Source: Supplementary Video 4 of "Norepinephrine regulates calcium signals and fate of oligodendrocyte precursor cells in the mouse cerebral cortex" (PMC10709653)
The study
The authors use two-photon microscopy in the somatosensory (S1) cortex of awake, head-fixed mice to study calcium signals in oligodendrocyte precursor cells, and examine neuronal inputs that might influence them. The mouse can move a floating cage (Mobile HomeCage) under itself while its position and speed are tracked.

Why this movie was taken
It records noradrenergic fibres in S1, seen through a cranial window in a Dbh-mGC6s mouse (Dbh-Cre; Rosa26-LSL-mGCaMP6s). These fibres carry a membrane-anchored calcium sensor, mGCaMP6s, brighter when calcium rises. Top left: pseudocoloured mGCaMP6s time series with clock. Top right: map of active calcium regions ("CaM") over the grey, static average projection of the mGCaMP6s signal, with the current count. Bottom left: mouse track in the cage (grey circle, drawn as an oval here). Bottom centre: speed (mm/s) against time. Bottom right: number of simultaneously active CaMs against time. Acquired at 5.1 frames/s, shown at 75 frames/s; the clock runs from 0 to about 588 s. Scale bar 10 µm.

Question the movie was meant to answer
How does calcium activity in these fibres vary over the recording, and does it bear any relation to the mouse's movement?

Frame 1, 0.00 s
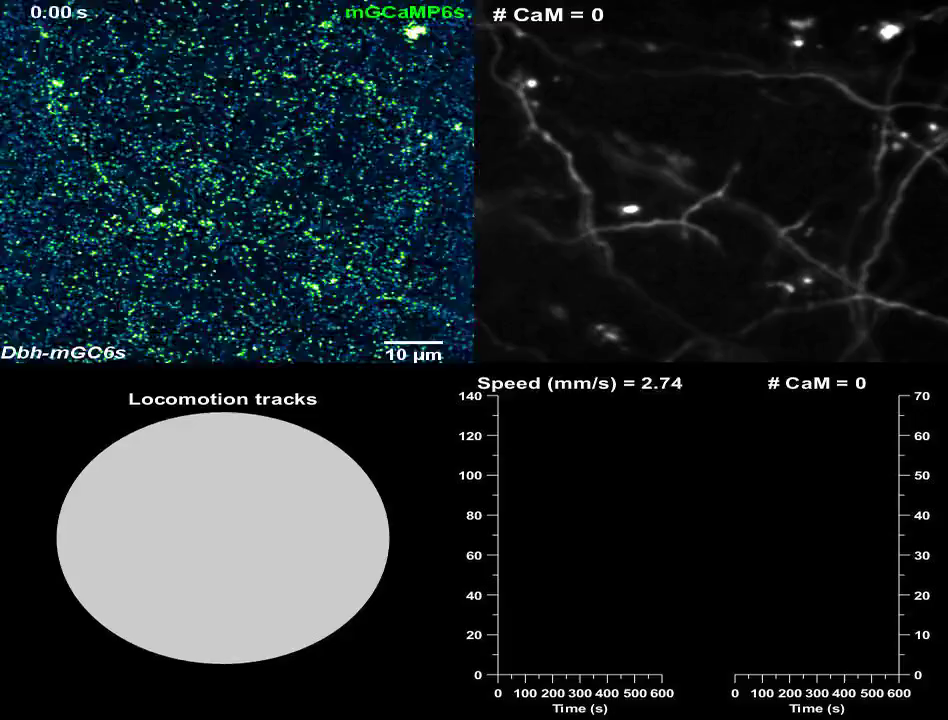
The fibres here are noradrenergic axons, whose cell bodies are known to lie in the brainstem locus coeruleus. The average projection shows them crossing this patch of S1 as thin, branching processes. Such axons release noradrenaline largely from varicosities, and it diffuses to neurons and glia, including precursor cells bearing adrenergic receptors. In other work, locus coeruleus neurons fire slowly at rest and in bursts with arousal, often around movement onset. Each spike reaching the axon opens voltage-gated calcium channels, and the calcium entry triggers release. Membrane-anchored mGCaMP6s therefore reports a likely correlate of noradrenergic output, though not noradrenaline itself, and its slow kinetics blur individual spikes into longer rises.

The experiment asks whether this activity tracks the animal's own movement, which would make noradrenaline a plausible behavioural-state signal to the precursor cells.

At the start the axons are quiet: no active region is detected, and their branches barely emerge from the single-frame noise although the average shows they are present. The few compact bright spots persist in the average, so they are probably steady fluorescence, perhaps swellings or autofluorescent material, rather than calcium events. The mouse is nearly still at 2.74 mm/s, with no track yet, so one frame cannot link quiet fibres to rest.

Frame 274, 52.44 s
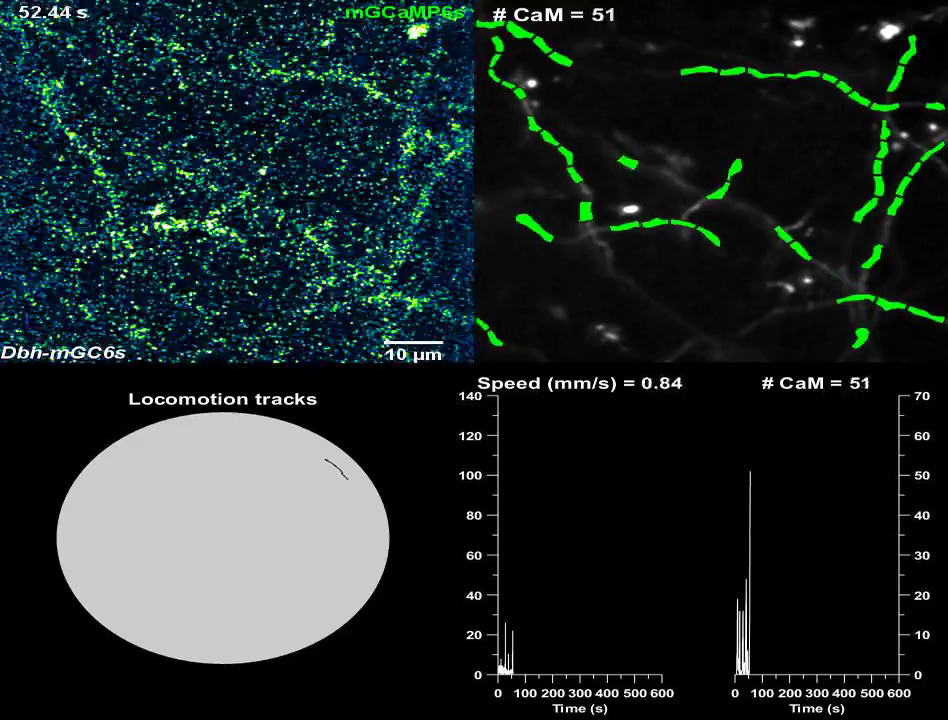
The noradrenergic axons are firing in brief, separate bursts, and the latest recruits most of the visible arbor. Active regions repeatedly rise to roughly 15 to 25 and fall back to none or a few, then reach 51 as mGCaMP6s brightens along several branches at once. Such co-activation suggests spikes invading whole arbors, probably from a shared locus coeruleus burst, rather than calcium arising independently at each varicosity. The adjacent segments are therefore probably not separate sources.

This peak comes about a second after a short movement of about 22 mm/s that extends the track, and speed is already back to 0.84 mm/s; slow sensor decay or continued firing could outlast the step. Speed alone does not set the response: a similar, slightly faster movement near 25 s accompanied far fewer active regions, at most 16, and early bursts, such as 19 regions near 7 s, came with barely any locomotion. Arousal or untracked movements may contribute. Tissue shift could also brighten fibres, though the compact spots stay in place.

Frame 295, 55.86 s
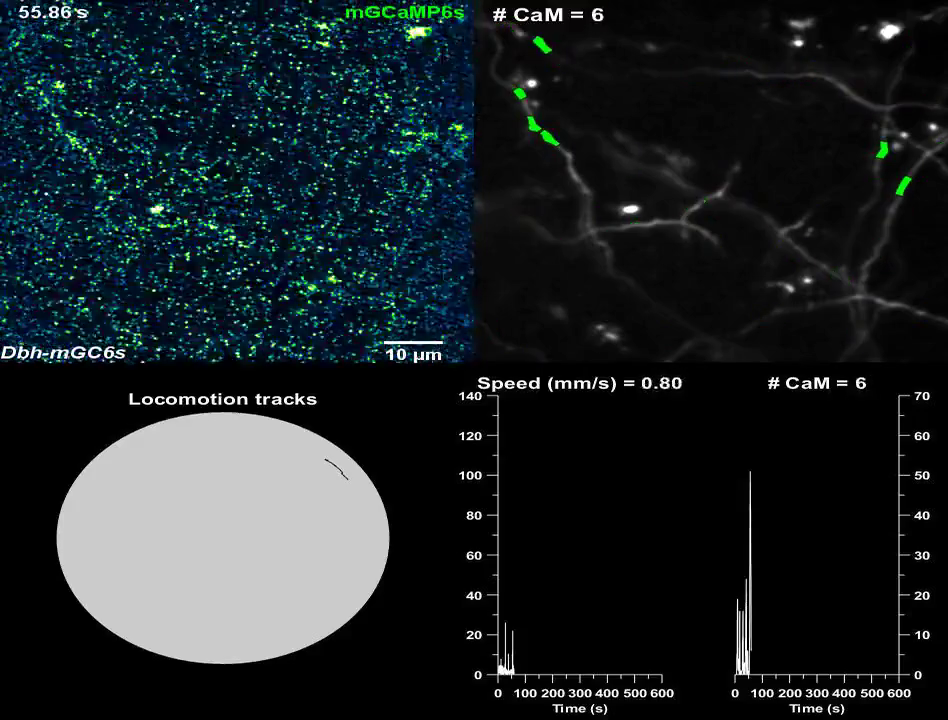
The noradrenergic axons are returning to rest as their shared burst ends and calcium clears, probably through membrane pumps and exchangers plus uptake into mitochondria. Active regions fall from 51 to 42, 27 and then 6 within 3.4 s, and mGCaMP6s dims along the branches. This decline is slow enough to include the sensor's own decay, so spiking and release may have ended before the signal did.

The branches drop out unevenly: the long branch across the top loses its activity early, the central branch later, and a few segments of the left and right fibres last. Larger initial rises or slower local clearance could explain the stragglers, but thresholding a fading signal would also break one axonal response into fragments, so they need not be separate sources.

The mouse stays nearly still (0.8 to 2.5 mm/s) with no obvious extension of its track, so ongoing locomotion is not sustaining this tail. Such a graded decay, with the compact spots in place, also makes tissue shift less likely.

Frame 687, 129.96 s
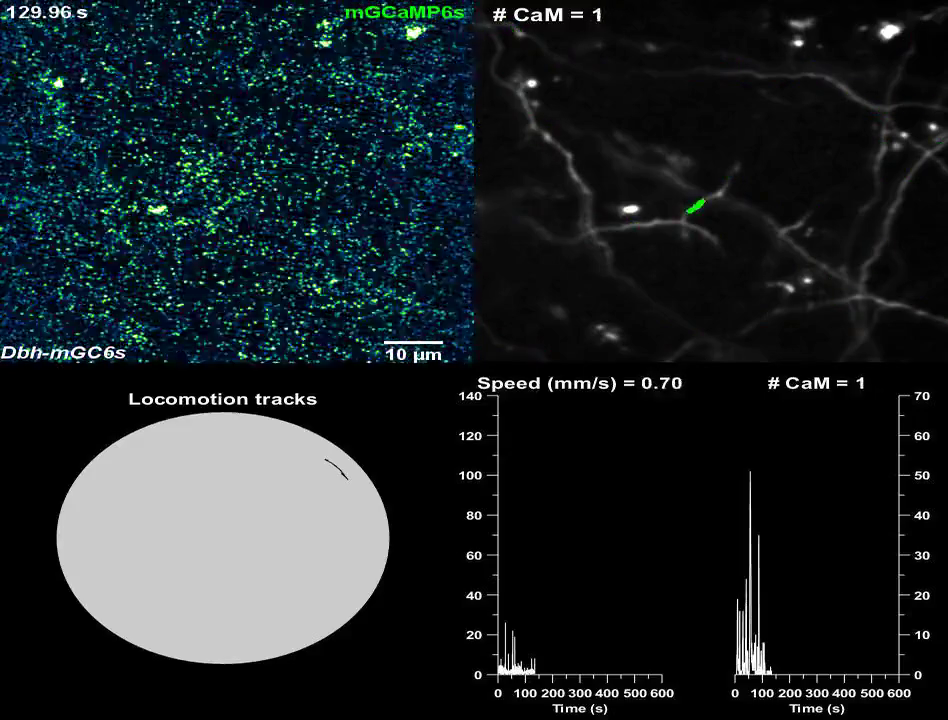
The noradrenergic axons fire one more broad burst, then settle into sparse activity, probably because locus coeruleus drive falls as arousal wanes. Active regions jump from 3 to about 35 at 83.22 s, return to none by 85.5 s, make smaller peaks of roughly 6 to 8 until about 103 s, then stay near zero.

Movement size again fails to predict the response. A step of about 19 mm/s near 58 s accompanies only about 10 regions or fewer, whereas the 83 s burst comes with movement no faster than about 7 mm/s and little track extension. Late movements of about 8 mm/s recruit almost nothing. Autoinhibition through α2-adrenergic receptors, known in locus coeruleus neurons, could limit responses soon after a burst, but untracked arousal could also explain the mismatch.

One segment of the central branch is active now, at a site also active at 104.88 s. It may be a locally excitable stretch, or a weak arbor-wide signal that crosses threshold only there.

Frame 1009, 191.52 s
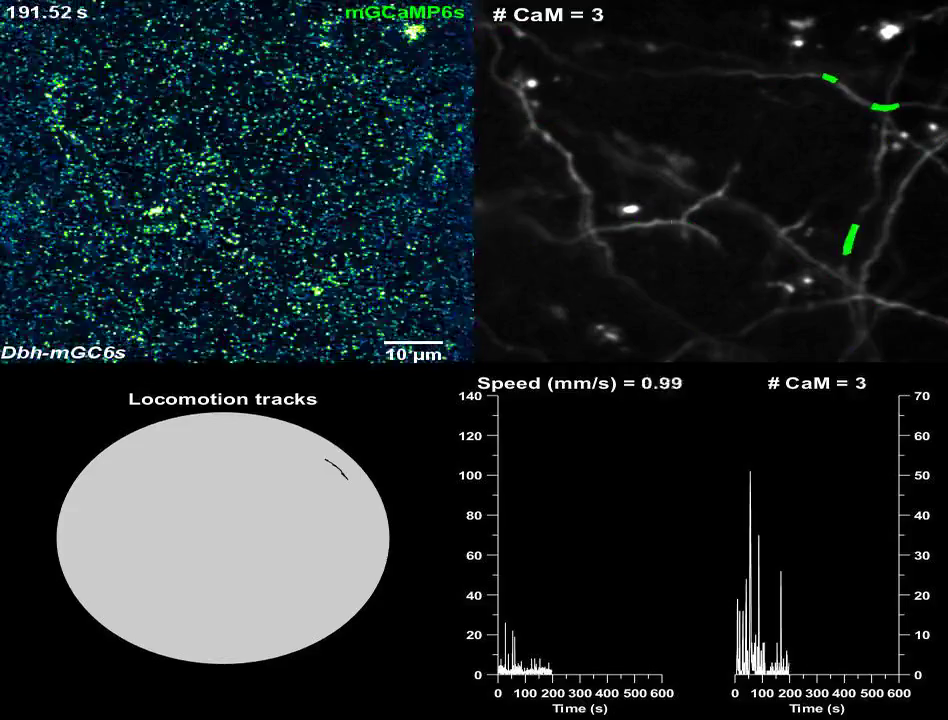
The noradrenergic axons stay mostly quiet, but one broad burst near 163 s shows they can still be recruited together. About 26 regions become active at 163.02 s, from none at 160.74 s, and are almost gone by 165.3 s, consistent with another brief locus coeruleus volley. It is weaker than the bursts of 51 and 35, perhaps because fewer spikes or fewer axons took part.

The mouse makes no matching movement, with speed near 3 mm/s and no clear track extension, so untracked arousal, such as whisking or alerting, could be the trigger. A smaller peak of about 8 near 149 s coincides with a slight speed rise to about 8 mm/s, and one of 6 near 183 s comes about 3 s after another, a loose association at best.

The three segments now active, on the long upper branch and toward the right fibre, follow several seconds at 0 or 1 active region, so they are a new weak rise rather than a lingering tail. Isolated activity has shifted between sites since 129.96 s, which weakens my idea of one especially excitable stretch and favours weak signals or noise crossing threshold.

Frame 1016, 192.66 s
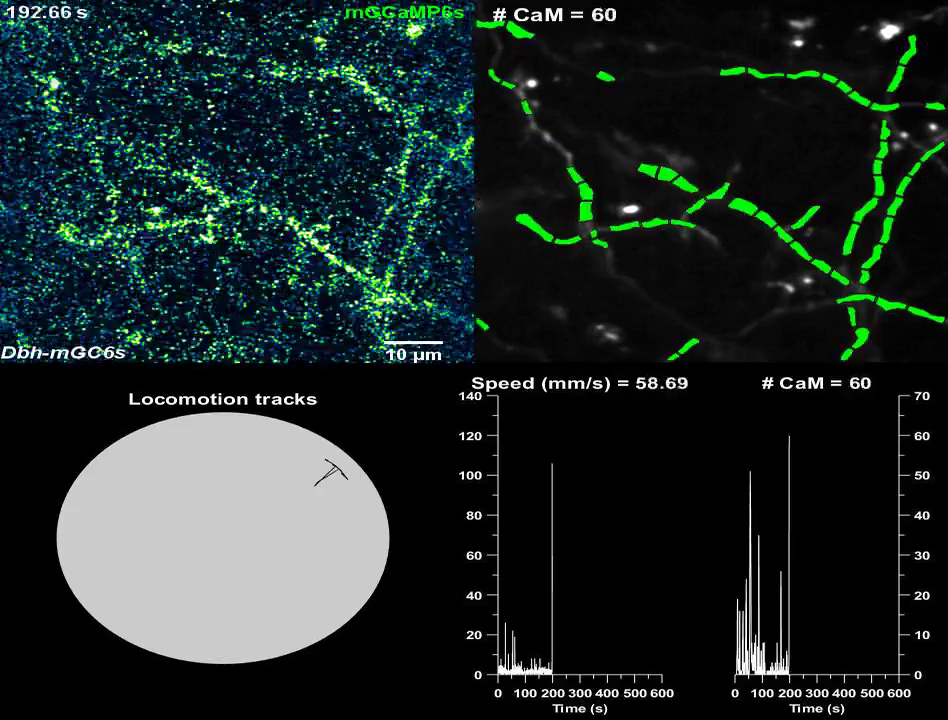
The noradrenergic axons fire their broadest burst so far, now paired with the mouse's first vigorous movement. Active regions jump from 3 to 60 within 1.14 s as mGCaMP6s brightens along the upper, central, diagonal, left and right branches, consistent with a strong locus coeruleus volley invading many arbors. Speed rises from 0.99 to a peak near 106 mm/s and is still 58.69, adding new lines to the track.

This is the clearest link to movement yet, but the 51-region burst needed only about 22 mm/s, so recruitment probably nears a ceiling set by the visible axons. The lower thin fibres remain mostly undetected, perhaps from weaker calcium or dim labelling.

These two moments cannot show whether calcium or movement began first; the three segments active at 191.52 s could have been early onset. The compact spot beside the central branch dims by about a third while the blurred process above it joins in and much of the left fibre goes uncounted. A brief focal shift with the step therefore probably changes which fibres are seen, although it does not by itself explain a rise across so many branches.

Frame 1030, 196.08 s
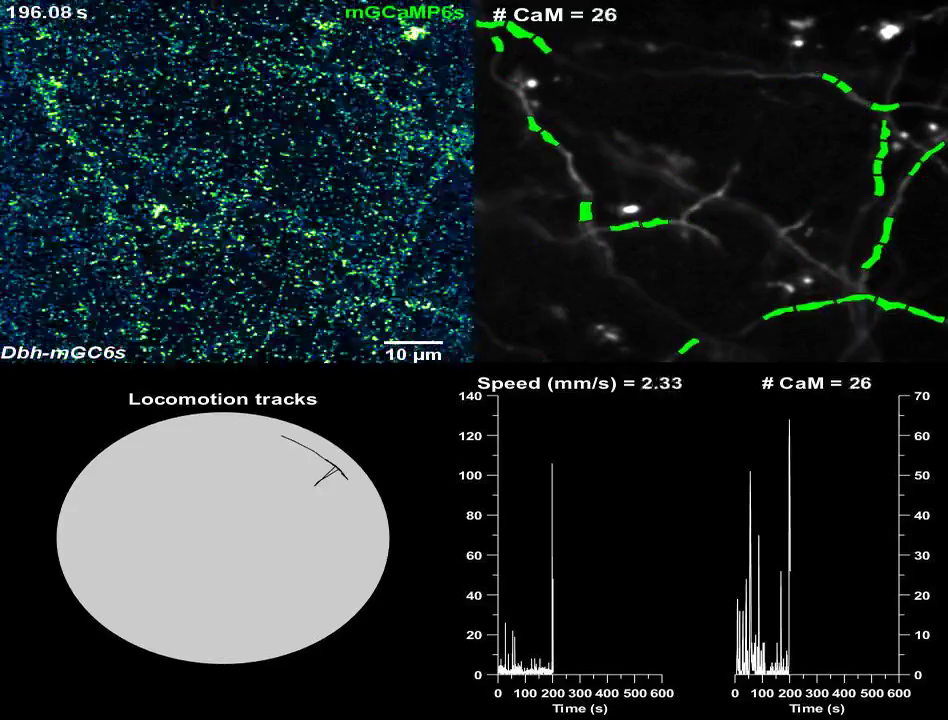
The noradrenergic axons stay strongly co-active for another second or so, then begin to wind down, even though the mouse moves again. Active regions peak at about 64, are 60 at 193.80 s, then fall to 47 and 26. The compact spot is sharp again by 193.80 s, so the broad recruitment is not an effect of focus. After slowing to 0.86 mm/s, the mouse makes a second movement of nearly 50 mm/s along the cage wall, yet the count keeps falling. Locus coeruleus drive may therefore mark the onset of a movement bout more than each step, as in other mice, where noradrenergic axons rise before walking and decay after it begins (PMC5105162). α2 autoinhibition or spike adaptation could blunt the second response.

The axons do not follow one time course. The diagonal branch and the twigs of the central branch fade to nothing, while two segments near the central branch's junction with the left fibre stay active. The left fibre brightens by 193.80 s, and the thin stretch leading into the lower-right fibre joins more fully and persists, so it is responsive after all. Separate axons recruited at different times would explain this, but returning focus could also bring different fibres into view.

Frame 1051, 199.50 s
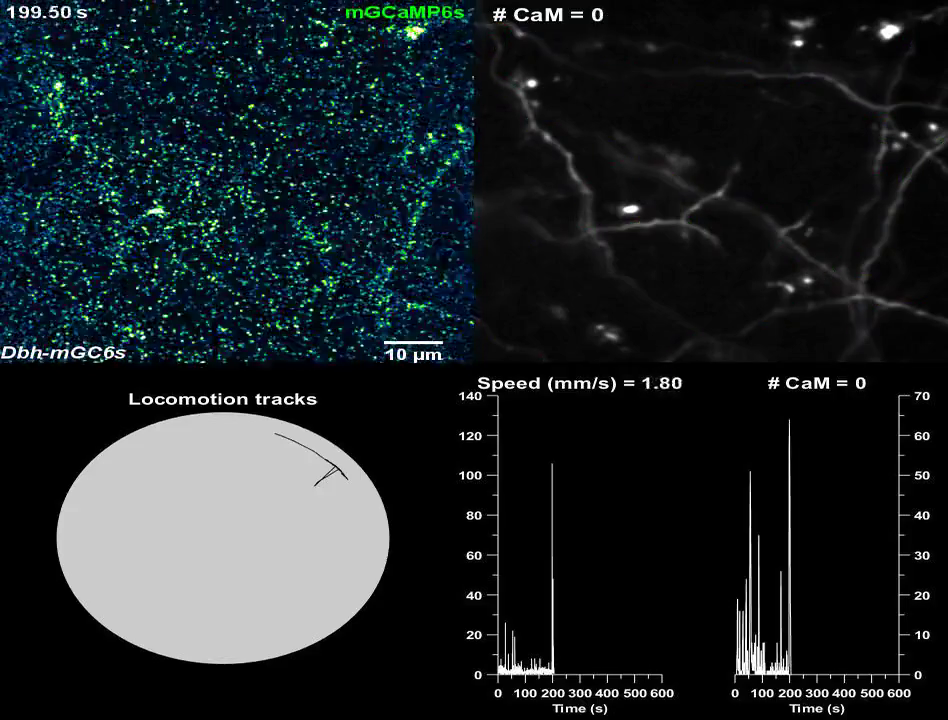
The noradrenergic axons finish their response to the movement bout and fall silent, probably because locus coeruleus drive has ended and the calcium is being cleared. Active regions drop from 26 to 16, then 3, then 0 within 3.4 s, a pace much like the tail of the 51-region burst. Clearance and sensor decay therefore seem to set the ending, whatever the vigour of the movement. The mouse only creeps along at about 2 mm/s by then, so the graded fade is hard to blame on a focal shift.

The thin stretch that joined more fully goes quiet by 197.22 s, while the lower-right fibre itself, active since 192.66 s, lasts until then and is silent by 198.36 s. The last active segments lie where the upper branch and left fibre converge and on the right fibre, favouring fibre-specific kinetics. Faint mGCaMP6s signal lingers along the left and right fibres at zero count, so "none active" means below threshold.

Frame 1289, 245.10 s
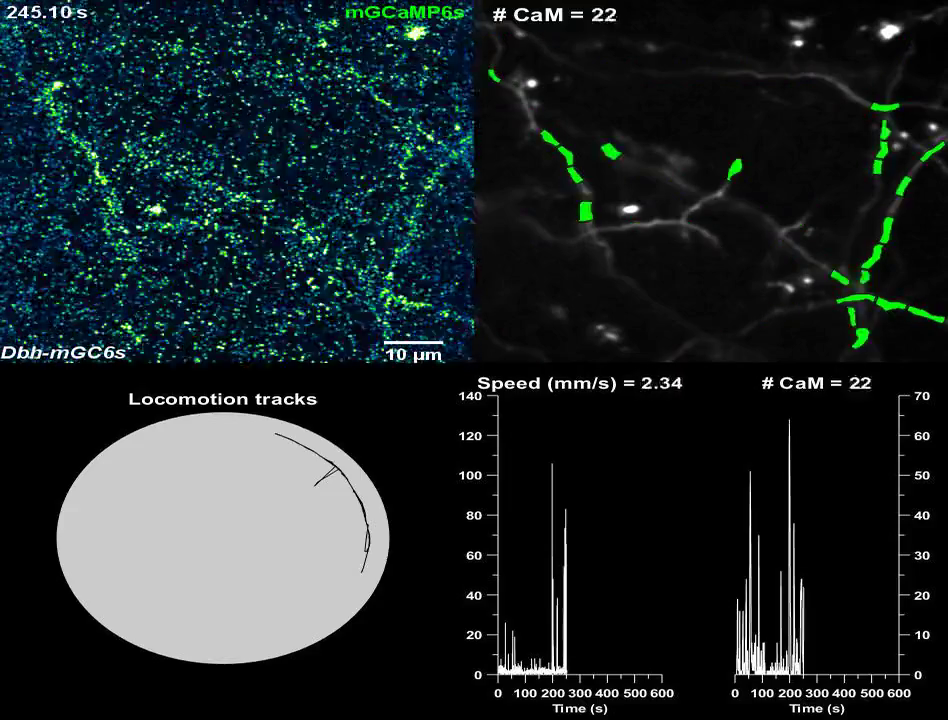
The noradrenergic axons now rise just ahead of the mouse's recorded movements, and their response does not grow with speed. Active regions reach 8 at 208.62 s with the mouse still, then about 38 as it moves at 35 to 39 mm/s, and are silent again by 214.32 s. After a minor rise to about 9 near 221 s, they reach 21 at 233.70 s at only 0.72 mm/s, about a second before steps of about 54 and then 73 to 83 mm/s, which recruit no more than about 24. In other mice, noradrenergic axons also rise before walking (PMC5105162), probably with whisking and arousal (PMC10238096); a late movement record would look the same.

The count falls to 3 to 5 by 243 to 244 s, then returns to 22 at 245.10 s, soon after a step of about 66 mm/s, so this is a new volley rather than a lingering tail. It also recruits a changed pattern. At 237.12 s the central branch is active with the right-hand fibres; at 245.10 s the left and right fibres dominate and the central branch is mostly off. Different axons may have fired, though a small focal shift during walking could contribute.

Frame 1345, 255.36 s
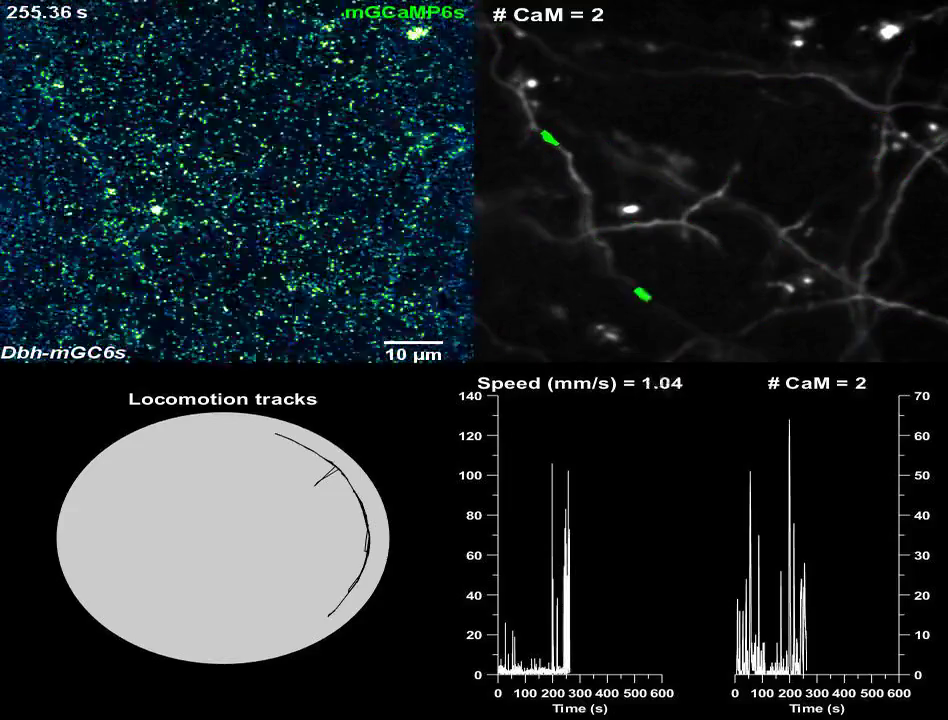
The noradrenergic axons are sustained through a run of walking, then fall nearly silent while the mouse is still recorded making fast movements. Active regions dip from 22 to 16, recover to 25 at 248.52 s (peak about 28), then drop to 13, 10 and 2. The renewed rise, with the diagonal right-hand branch joining, suggests fresh spikes.

The fastest step of this run, about 102 mm/s near 250 s, comes just after the count has halved, and a later one of roughly 73 mm/s near 255 s that extends the track finds only 2 active regions. A similar speed accompanied about 60 near 192 s. Response therefore declines across this run, fitting adaptation, α2 autoinhibition or waning arousal. A focal shift could hide some activity, since the compact spot dims at 248.52 and 251.94 s, and a slightly late movement record would place each step on a falling phase.

The right vertical fibres go quiet by 251.94 s, while the upper left fibre and lower-right fibre persist to 253.08 s. Fibres that outlast others in one burst therefore need not do so in the next.

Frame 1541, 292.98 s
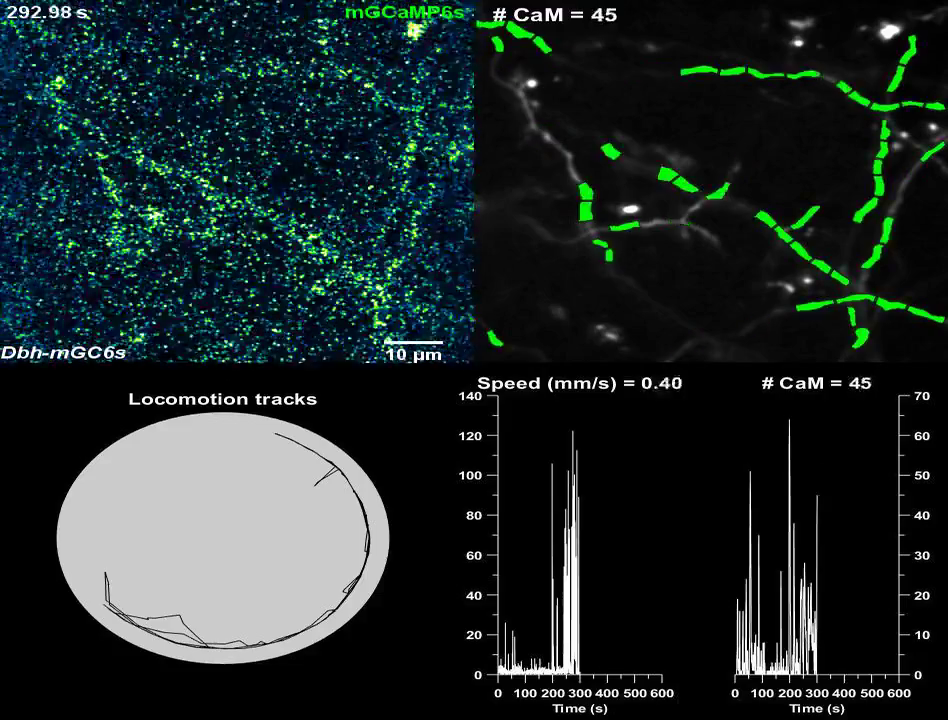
The noradrenergic axons stay modestly active through the mouse's most vigorous walking so far, fall silent as it stops, then fire a broad burst while it is still. Before the walking, active regions rebound to 22 at 261.06 s with speed below 7 mm/s, about 2 s ahead of a 74 mm/s step. Movements peaking near 122 mm/s then carry the mouse along the wall, yet recruit only about 23; at 273.60 s, a speed of 55.48 mm/s accompanies just 8. Activity recurs mostly on the upper left, right and lower-right fibres, suggesting low-level firing or local signals rather than arbor-wide volleys.

A step of about 89 mm/s near 288 s is followed by 0 or 1 active regions until 290.70 s. The axons then reach 23 and 45 within 2.3 s, at 0.40 mm/s. This burst starts too long after that step to be its direct response, and shows that any adaptation or α2 autoinhibition is reversible or overcome by renewed arousal.

The burst recruits the upper, diagonal and right branches but spares most of the left fibre. A blurred process above the central branch joins in while the nearby compact spot dims to less than half, so a focal shift probably shapes this pattern, although no cage movement is recorded now.

